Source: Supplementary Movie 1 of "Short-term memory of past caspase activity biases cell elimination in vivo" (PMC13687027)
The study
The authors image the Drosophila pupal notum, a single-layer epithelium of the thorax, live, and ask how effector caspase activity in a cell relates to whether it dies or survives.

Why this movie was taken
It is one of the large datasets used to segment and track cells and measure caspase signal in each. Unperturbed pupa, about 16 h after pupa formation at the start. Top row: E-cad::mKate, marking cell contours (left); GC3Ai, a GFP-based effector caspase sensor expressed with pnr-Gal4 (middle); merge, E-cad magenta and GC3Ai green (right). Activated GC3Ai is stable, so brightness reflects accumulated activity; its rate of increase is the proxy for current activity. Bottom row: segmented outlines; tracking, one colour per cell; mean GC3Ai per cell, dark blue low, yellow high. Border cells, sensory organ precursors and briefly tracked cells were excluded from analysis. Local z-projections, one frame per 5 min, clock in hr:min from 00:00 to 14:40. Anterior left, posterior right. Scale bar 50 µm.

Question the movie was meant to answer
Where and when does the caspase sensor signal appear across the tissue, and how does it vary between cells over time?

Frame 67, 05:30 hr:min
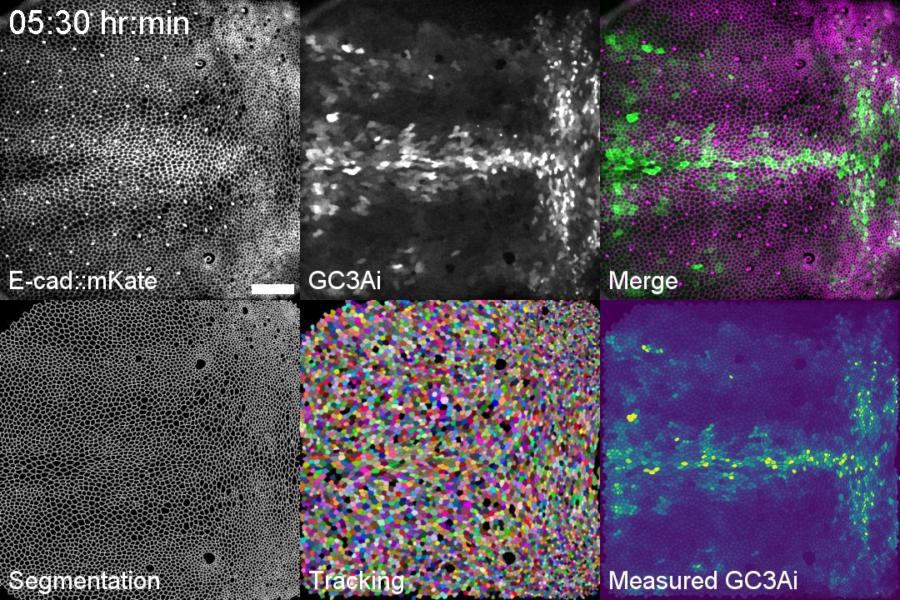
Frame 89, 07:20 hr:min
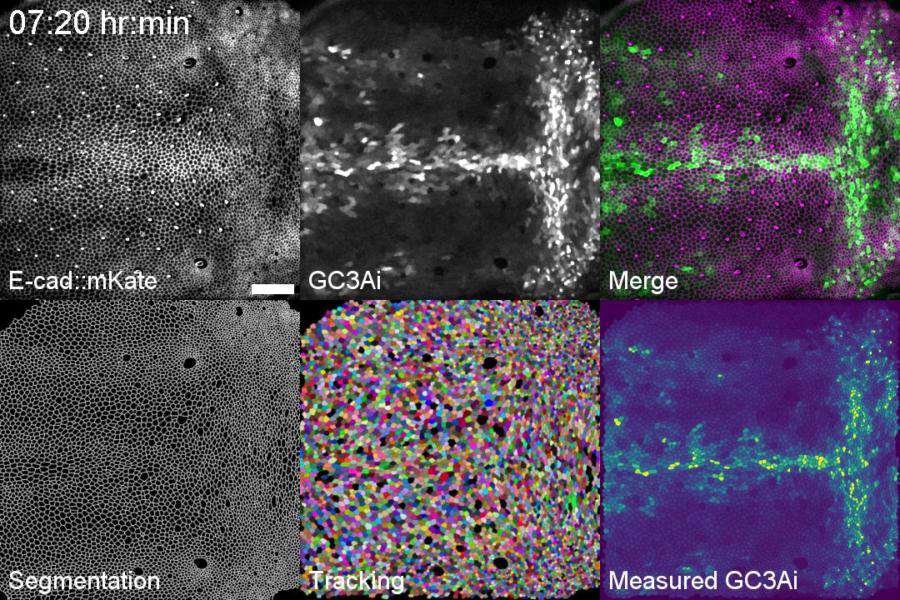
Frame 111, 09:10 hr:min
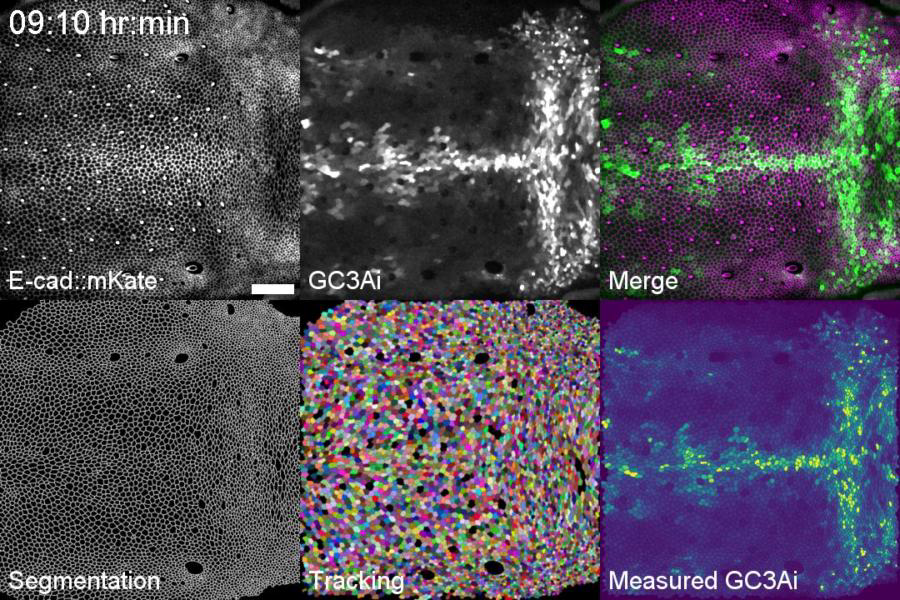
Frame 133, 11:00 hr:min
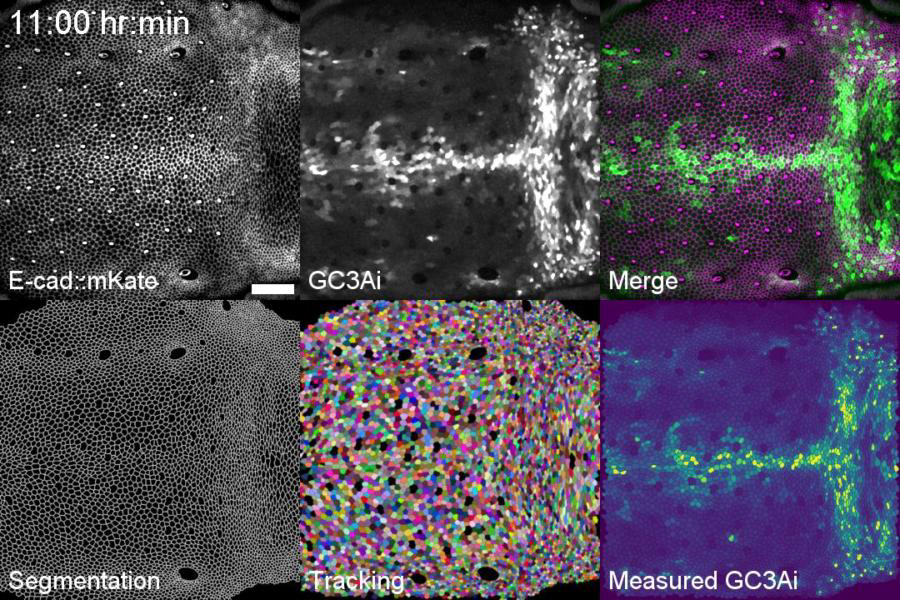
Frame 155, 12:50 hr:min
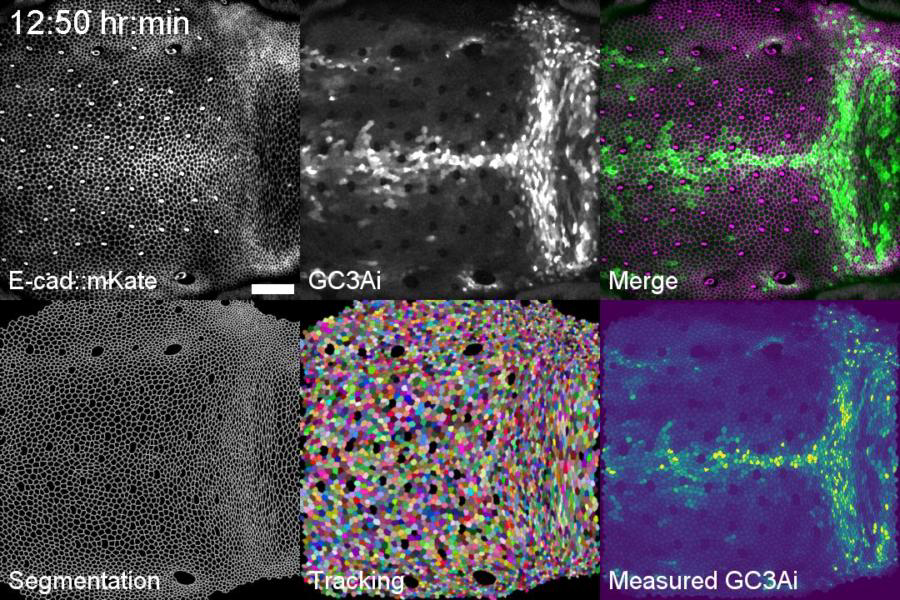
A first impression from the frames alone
A lateral cell dies after a short caspase rise while midline cells with long-standing signal stay in the sheet. Seen: one faint lateral cell brightens from about 08:40, narrows its apex and closes by about 10:50 among dim neighbours. Over the same hours, cells of the midline arc stay GC3Ai-positive with closed outlines. Inference: the caspase dose or rate needed for extrusion may differ between regions or with a cell's history, so accumulated signal alone would not predict fate. Alternative: the lateral cell had a steeper rate while arc cells carry old, stable sensor. This is one death, so it is only a lead.

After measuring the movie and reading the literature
Dying lateral cell may be a bristle-like cell
The one side-region cell followed here really dies, but it was already small, rich in the adhesion protein E-cadherin and unusually close to bristle organs about 90 minutes before its caspase signal rose, so this single cell cannot show that ordinary skin cells in different regions tolerate different caspase doses.

The pupal notum sheds many cells along its midline and posterior arc but few laterally. The first reader saw one lateral cell light up with the caspase sensor and vanish while midline cells with older signal stayed, and asked whether the lethal dose differs by region or history. The tests that would settle this, death probability at matched rate per region and a sensory marker in this cell, could not be run on these panels.

What is seen: one cell dies. GC3Ai is flat to frame 101, rises from 103-105 to 190 by frame 125 against a background near 38, and the apex closes by about 132-135. The apex was already small and E-cadherin-rich by frame 85, about 90 min before the sensor rose. A bright body then remains below the sheet, and the Measured panel assigns its light to a surviving cell.

The dose contrast is not established. Survivors' median peak hourly rises are low (21 midline, 15 arc), but by raw count 46 of 296 midline and 30 of 195 arc survivors reach the target's 46 units. Four of four inspected were passing blobs or neighbour spill; the others are uninspected. Rate versus old stable sensor remains the simplest account. The paper already reports that absolute GC3Ai barely predicts death, that its derivative does so partly, and that thresholds vary; its optogenetic map makes the midline more sensitive, opposite to the reader's suggestion.

What the passages I read do not discuss is this cell's identity. It resembles nearby bristle organs in E-cad. Among 33-43 strong spots per seed frame from 80 to 110, it is the one lost, and its nearest spot is 15.8 px away, under the 5th percentile of 17.3. Against this, at a looser threshold 3 of 61 spots fade, one of them without caspase signal; a nearby later loss was not inspected; it has no GC3Ai-dark hole like most bristle organs. The hid RNAi movie lost 0 of 35-45 spots, which is weak given one loss in the control. Movie 2's single ordinary death shows no rosette.

I infer a late, crowded, sensory-organ-like cell at about 0.45, against about 0.4 for a slowly constricting epidermal cell. Death of SOP-like cells that refines bristle spacing is a memory-only lead. An SOP marker with GC3Ai in several unperturbed pupae, scoring E-cad-rich lateral spots that vanish, would decide it.

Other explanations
1. Ordinary epidermal cell constricting slowly, E-cad concentrated by the small apex. For: no marker, no GC3Ai hole, threshold-dependent uniqueness. Against: E-cad enrichment precedes GC3Ai by at least 90 min; the one example death in Movie 2 keeps a normal apex until about onset (n=1). About 0.4.
2. Lateral cells need less caspase than midline cells (reader's inference). For: raw counts contain midline and arc survivors at the target's rate. Against: 4 of 4 inspected were contaminated, and the source's uniform optoDronc map shows the midline and anterior/posterior bands to be MORE sensitive. About 0.07.
3. Arc and midline cells carry old stable sensor at low current activity. For: stable GC3Ai; Tjur's R2 0.016 for intensity versus 0.301 for its derivative; low median rises in survivors. Against: a sizeable raw minority has high apparent rises, mostly uninspected. About 0.65, compatible with the best reading and rival 1.
4. ERK protection by dying neighbours in dense death zones. Reported in the source, not visible here.
5. Artefact. The death is real; after f126 brightness is saturated or basal debris and is not a rate.

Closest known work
Nearest opened: PMC13687027 (source): same movie; accumulated GC3Ai alone does not predict death, rate partly does, regions differ, with midline more sensitive. Left as new: only the E-cad history and crowding of this one cell.
PMC9233712 (opened by keyword): same lab, notum extrusion; averaged E-cad in 27 extrusions of about 30 min; caspase precedes extrusion. No E-cad-rich lateral cell in the passages read.
Not opened, abstracts only: PMC10323232 (DeXtrusion), PMC12992536 (Hbs/Rst zones), PMC9942801, PMC4461398 (survival after caspase activation; rate threshold).
From memory, not found in searches (16, 29, 30, 34): Koto et al. 2011, apoptosis of SOP-like cells refining bristle spacing. The "known kind" label rests on this untested lead for the cell's identity and on the source paper for the caspase behaviour.

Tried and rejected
Upper lateral GC3Ai spot (x~188, y~113): flickers, sheet stays closed. Automatic tracking of the target failed, outline only a few pixels; hand path used. Raw counts of matched-rate survivors (46 midline, 30 arc at 46 or more) not accepted at face value after 4 of 4 inspected were contaminated, but not dismissed for the uninspected rest. f70 lost spot is a macrochaete. First hid-movie attempt returned no counts, repeated with a faster normaliser and different thresholds. Death probability per region at matched rate not computed.

